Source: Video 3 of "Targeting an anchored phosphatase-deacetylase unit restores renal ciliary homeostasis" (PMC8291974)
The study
The authors use knockout mice, gene-edited mouse inner medullary collecting duct (mIMCD3) cells and kidney models to ask how AKAP220 and its binding partners, including protein phosphatase 1 (PP1) and the deacetylase HDAC6, affect primary cilia and the actin cytoskeleton.

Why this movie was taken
It is one of three fluorescence recovery after photobleaching (FRAP) movies; the other two show wild-type and AKAP220 knockout cells. Here the cells are AKAP220-ΔPP1 knock-in mIMCD3 cells, in which the main PP1-binding motif of AKAP220 (KVQF) is replaced. They express lifeact-GFP, which labels actin filaments (shown in grey; brighter means more label). The paper says actin at cell-cell junctions (cortical actin) was bleached, with a 0.05 s pulse at 488 nm. Single panel, live imaging, 60X objective, 37°C. Five images were taken before the bleach, then one every 100 ms for 10 s by the methods; the figure legend gives 0–20 s. No clock or scale bar is visible in the frames supplied.

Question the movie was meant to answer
How does the lifeact-GFP signal in the bleached region behave over time in these mutant cells?

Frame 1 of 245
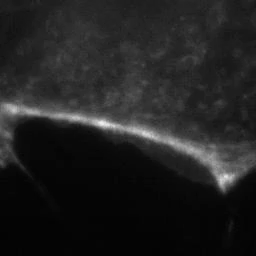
These kidney collecting-duct cells carry a dense belt of actin filaments beneath the membrane, which in an epithelium braces the cell edge and ties into junctions. In general, such a belt is maintained by turnover: filaments gain and lose subunits, while myosin and crosslinkers keep them bundled and under tension. AKAP220 anchors signalling enzymes, and in this mutant its main PP1-docking motif is replaced, so the question is whether losing that phosphatase link changes cortical actin dynamics. Lifeact-GFP reports filaments by binding them reversibly. After bleaching, recovery will therefore mix exchange of the probe itself, which is known to be fast, with filament turnover and movement.

The cell now has an intact, continuous cortical bundle with no bleached gap, as expected before the pulse. The bundle has several denser patches and bows smoothly inward between two bright corners, a shape that suggests tension between anchored points. Inside it, the cytoplasm holds only a weak, mottled signal from sparser filaments and free probe. A dim, thin sheet extends beyond part of the bundle, probably a flat lamella. The darkness further out could be a cell-free gap or a neighbour lacking the probe, so this frame alone does not confirm a cell–cell junction.

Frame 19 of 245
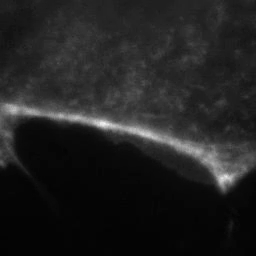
The cortical actin belt is holding steady: it stays continuous between the same two corners, with the same inward bow and no dark gap. Its brightest patch has not moved along the bundle, and the neighbouring patch only looks slightly more even, a change too small to separate from flicker. Filaments and probe may still be exchanging underneath, but with every site equally labelled, balanced gain and loss leaves the signal unchanged. Only bleaching a segment would expose that exchange.

The stable shape also argues against net contraction or sliding of the bundle on this short timescale, so tension and anchorage are probably near balance. The thin sheet beyond it keeps its outline, with no visible protrusion or retraction. The weak interior texture shifts subtly, perhaps as sparse filaments and free probe move through the focal plane. This is probably still the pre-bleach baseline, and it says nothing yet about the effect of losing PP1 docking.

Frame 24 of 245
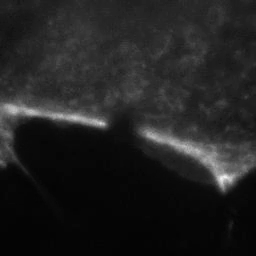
The cortical belt has now been bleached: lifeact-GFP along a short mid-segment loses about nine-tenths of its fluorescence, which confirms that the earlier frames were baseline. The loss shades off at both ends and takes in the gap-facing side of the bright patch, so the patch is itself part of the bleached zone. The actin is probably still in place but carrying dark probe. A cut bundle under tension would be expected to recoil, yet the flanking stretches and both corners keep their positions. That makes severing unlikely, though one frame cannot exclude it. The flanks look about 5% brighter, probably because each image is rescaled to the same overall brightness rather than because they gained label.

The pulse also darkened the nearest part of the thin sheet, so this loss of signal is not retraction. The cytoplasm just inside the bundle loses more than half its signal, and the loss fades deeper into the cell, as spread light or bleached probe already diffusing away would produce. Unbleached probe in the cytoplasm and along the flanks is the likely source for refilling. No recovery can be judged yet, so this is the starting point for testing the PP1-docking mutant.

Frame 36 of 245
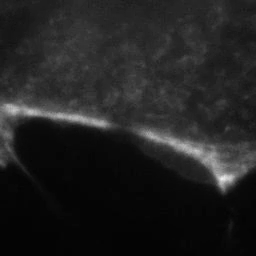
Unbleached lifeact-GFP is re-entering the bleached zone, and the cytoplasm has a small head start over the bundle. The strip just inside the bundle regains about a third of what it lost, mostly at once, but stays clearly dimmer than before the pulse. The core of the cortical segment regains about a fifth, rising to roughly 30% of its original signal as a faint, narrow bridge along the old path. A quick first step in the cytoplasm fits free probe diffusing in. The bridge is probably incoming probe swapping with bleached probe on filaments that never left. The flanks still show no recoil, which weakens the severing alternative further.

The surviving side of the patch dims by about a tenth as the gap brightens, so the bundle end loses its sharp, bright tip and grades into the bridge. Bright and dark probe mixing across that boundary would do this, though slight defocus could contribute. Recovery is still small compared with the flanks. It is too early, and probe exchange too likely a contributor, to read it as actin turnover or as an effect of losing PP1 docking.

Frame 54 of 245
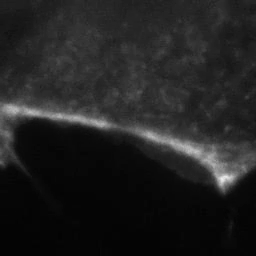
The bleached stretch of cortical actin is regaining its label in place: the faint bridge strengthens into a continuous, still dim and narrow strand joining the two flanks, with its core rising from about 30% to 50% of the original signal. It follows the bundle's original curve, and neither the flanks nor the corners recoil, so the signal is probably returning to filaments that stayed put rather than from bundle sliding in or a cut being repaired.

The gap fills along its whole length at once: its middle regains at least as large a share of its lost label as its ends do. That suits probe binding from the cytoplasm all along the bundle better than a front spreading in from the flanks, although some movement along the bundle may add to it. The cytoplasm beside it is still refilling too, so local supply may help set the pace. If the movie spans about 20 s, this interval lasts about 1.5 s. In other cells, actin in stress fibres turns over with a time constant of about 5 min (PMC9639824), so lifeact exchange probably dominates here. Recovery remains incomplete, and any effect of losing PP1 docking needs comparison with wild-type cells.

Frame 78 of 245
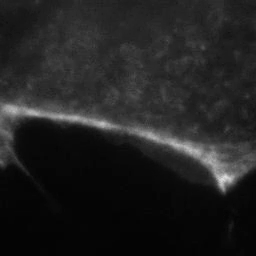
The bleached cortical segment keeps exchanging dark lifeact-GFP for bright: its core rises from about half to about 60% of the original signal, and the dim bridge becomes a broad dip. The gain is gradual, with no sudden step. The patch beside it, partly darkened by the pulse, begins to regain its peak. The flanks and corners show no recoil, so the label is most likely returning to a bundle that stayed in place, through probe rebinding with some possible subunit turnover. The whole dip brightens, rather more on the side toward the patch, so binding from the cytoplasm along its length and some supply along the bundle could both contribute.

The thin sheet just beyond the bleached segment also regains signal, extending its visible area back along the bundle. This supports the earlier reading that the pulse darkened the sheet rather than making it retract, though slight new spreading cannot be excluded. Its return started more slowly than the cytoplasm's but has now caught up: both have regained a little over 60% of what they lost. A thin sheet may offer probe a narrow route in at first. Recovery is substantial but incomplete, so any immobile fraction remains unknown.

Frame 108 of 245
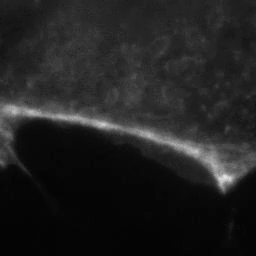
The cortical bundle has now replaced about 70% of its bleached lifeact-GFP. The dip fills until the belt reads as one continuous curve, leaving a dimmer, thinner stretch at about three-quarters of its original signal. The gain is slower than the first return of the bridge. That is expected even if binding and release continue at the same rate: as dark probe becomes scarcer in the segment, each swap adds less net signal.

The neighbouring patch brightens too, although it is still about 15% below its level before the pulse. Its peak has returned to the same place along the bundle, so it is probably a denser cluster of filaments whose binding sites persist as probe comes and goes. The bundle shows no sliding along its length, again favouring exchange in place. The remaining dimness could be slowly exchanging probe, or simply fewer filaments there, so it does not yet show an immobile fraction. Beyond the bundle, the bleached part of the sheet is back to its earlier visible extent, as expected if it lost label rather than membrane.

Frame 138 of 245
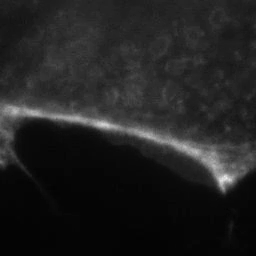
The cortical bundle is still taking up bright lifeact-GFP, but slowly: the bleached stretch rises from about 75% to nearly 80% of its original signal, and the patch beside it also gains a few percent. Bright probe arriving now only slightly exceeds bright probe leaving, so exchange can continue with little net change. The dip that remains could be a slow fraction, a thinner part of the bundle, or local probe depletion. The cytoplasm just inside is still about a sixth below its own baseline, which keeps depletion possible.

The bundle's curve keeps its form, but most of the belt and the corner farther from the sheet have edged outward since the pulse, by less than a tenth of the bundle's width. The other corner barely moves. The sheet next to the bleached stretch becomes clearer, and its edge lies slightly beyond where it began, so slow probe return may be joined by slight advance of the cell edge. Deeper in the cytoplasm, a faint ring grows more distinct, perhaps actin around a vesicle or probe excluded from an organelle, though a small focus shift could also reveal it.

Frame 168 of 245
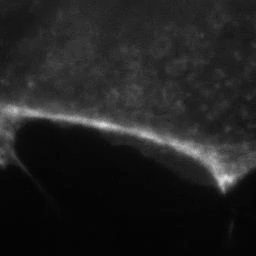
The cortical bundle is close to its plateau, but the bleached stretch is still gaining bright lifeact-GFP, from nearly 80% to about 84% of its original signal. The gain is small but larger than the scatter between images. It argues against a fixed immobile fraction as the whole cause of the earlier dip, and points to slow exchange or late resupply of probe. The patch gains as well, to a little over 90% of its first brightness. Slow actin turnover could also contribute, and this probe cannot separate it from rebinding.

The patch keeps its place along the bundle and the inward curve keeps its form, so the filaments hold their pattern while their label is renewed. The belt continues to edge outward by a very small amount at the corner farther from the sheet, while the corner beside the sheet stays almost fixed. That could be slight advance or relaxation of the cell edge. In the cytoplasm, some faint rings blur while others stay clear and small spots shift, which fits mobile structures or a slight focus change better than a stable actin coat.

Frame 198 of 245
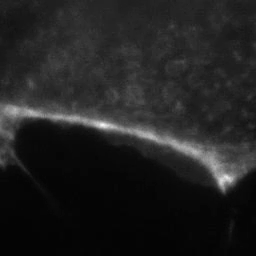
The cortical bundle is reaching a plateau: the bleached stretch gains only another percent or two, to about 86% of its original signal, so lifeact-GFP binding and release look nearly balanced. What is still missing is concentrated in the middle of the stretch and on the side away from the patch. A modest slowly exchanging fraction, fewer filaments than before or lasting local depletion remain possible. Because each image seems rescaled to constant brightness, slow bleaching from imaging cannot be read directly.

The patch now returns to about its brightness before the pulse, in the same place along the bundle. Its crisper look is therefore recovery of label on persistent binding sites, with no evidence of new filament assembly. The bundle's curve keeps its form, although the belt lies about a tenth of its width farther out than at the start. Most of the label has returned without visible remodelling of the bundle, which fits probe rebinding as the main route. Whether losing PP1 docking altered the rate or extent still requires the wild-type and knockout curves.

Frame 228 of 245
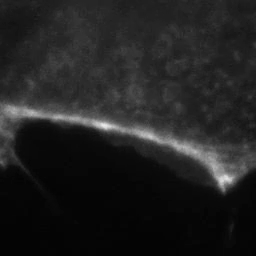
The cortical bundle stays at its plateau, with bright lifeact-GFP binding and leaving at about equal rates. The once-bleached stretch remains continuous at roughly 87% of its first signal, with no gain beyond flicker. Part of the dip was there before the pulse, when this stretch was already thinner than its neighbours, but it is now somewhat deeper. A structurally thin stretch together with a small unrecovered fraction therefore seems likeliest. That fraction could still exchange over minutes, which this movie is too short to show. The patch keeps its regained brightness and place, which supports renewal of label on lasting binding sites.

The inward curve keeps its form, and the belt and the sheet edge beside the bleached stretch remain slightly farther out than at the start, so the edge was nearly but not completely still during recovery. Deeper in the cytoplasm, faint rings come and go, probably vesicles or other organelles passing through focus, with actin around them or probe excluded from inside. The mutant cortex therefore regains most of its label without visible remodelling, but this movie alone cannot assign that behaviour to lost PP1 docking.

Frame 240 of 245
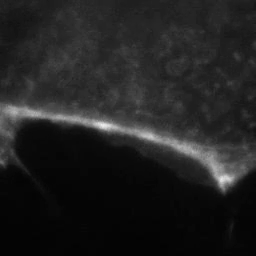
The cortical actin bundle ends the recovery at its plateau, with lifeact-GFP binding and release still roughly in balance. The once-bleached stretch holds at about 87% of its original signal, and any fullness it seems to gain is within flicker. The patch stays at its level before the pulse. The choice between fewer filaments in that stretch, a small slowly exchanging fraction and lasting local depletion therefore stays open.

The patch holds its place along the bundle and the inward curve keeps its form, so anchorage probably remains sound, although most of the belt rests slightly outward of where it began while the corner beside the sheet has hardly moved. In the cytoplasm, one faint ring fades while another remains, as expected if organelles drift through focus. Across the movie, this mutant cortex regains most of its label on a bundle that keeps its pattern, probably mainly by probe exchange with an unknown share of actin turnover. Any effect of lost PP1 docking must come from measured curves across genotypes.

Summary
A belt of actin filaments braces the cell edge, and lifeact-GFP binds those filaments reversibly. Bleaching exposes this exchange: dark probe leaves while bright probe arrives. The movie holds only 41 different images, each shown for about six frames, four of them before the pulse. No clock is shown, so these times assume a 20 s span, or 0.5 s per image; a 10 s span would halve them.

The belt is stable until the pulse, first seen in frame 24, removes about nine-tenths of the label from a short segment, part of the neighbouring patch, and more than half from the cytoplasm just inside. By frame 36 (1 s after the pulse) the cytoplasm has regained about a third of its loss and the bundle core about a fifth. The bundle then fills along its whole length, reaching about half its original signal by frame 54 (2.5 s), three-quarters by frame 108 (7 s), 84% by frame 168 (12 s), and a plateau near 87% from about frame 198 (14.5 s).

The flanks show no recoil, which argues against severing. The patch falls to about 70% of its peak and returns to its full brightness in the same place. Filaments therefore probably persisted while the probe was replaced, with an unknown contribution from actin turnover.

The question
The bleached region in this mutant cell loses its signal abruptly, recovers quickly and then slowly, and levels off a little below its original brightness. A single exponential with a time constant of about 4 s describes most of the rise, and half of the eventual rise is reached in a little over 2 s. Stress-fibre actin in other cells turns over with a time constant of about 5 min (PMC9639824), so probe exchange probably dominates. The movie answers the question clearly for the course, but less so for extent: each image seems rescaled to constant brightness, which hides imaging bleaching and total loss. Frame 1 already has a thinner stretch where the final dip lies, but the dip ends deeper, so it is partly structural and partly unrecovered.

Measured the same way, the bleached region recovers faster in the wild-type movie and slower in the knockout movie: about 88%, 71% and 60% of the lost signal returns in 7 s in the wild-type, mutant and knockout cells. These are single cells with different bleach depths and shapes, so they do not show what losing PP1 docking changes.

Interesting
1. The bundle regains its original pattern, including the patch and thin stretch, and the middle of the gap fills about as fast as its ends. Stable binding sites supplied from the cytoplasm could act as a template for returning probe. I am fairly confident of the pattern, less of the cause. FRAP of GFP-actin beside lifeact, with and without jasplakinolide, would help separate subunit turnover from probe exchange.

2. Most of the belt edges outward by about a tenth of its width after the pulse, together with one corner and the sheet edge beside the bleached segment, while the corner beside the sheet and a thin fibre outside the cell stay almost fixed. Stage drift would move everything, so this is probably real local movement: slow advance, or slight relaxation of tension. Confidence in the movement is moderate and in the cause low; the pulse may have nothing to do with it. A membrane marker and unbleached controls would test this.

3. The belt bows inward beside dark space, with a thin fibre extending outside it, so it may be a contractile arc at a free edge rather than a junction. In MDCK kidney epithelium, concave free edges assemble actin cables (PMC10482382), and the wild-type and knockout movies also show an edge facing dark space. I am moderately confident. E-cadherin, ZO-1 and vinculin staining would identify contacts and adhesions, and laser cutting with myosin inhibition would test tension.

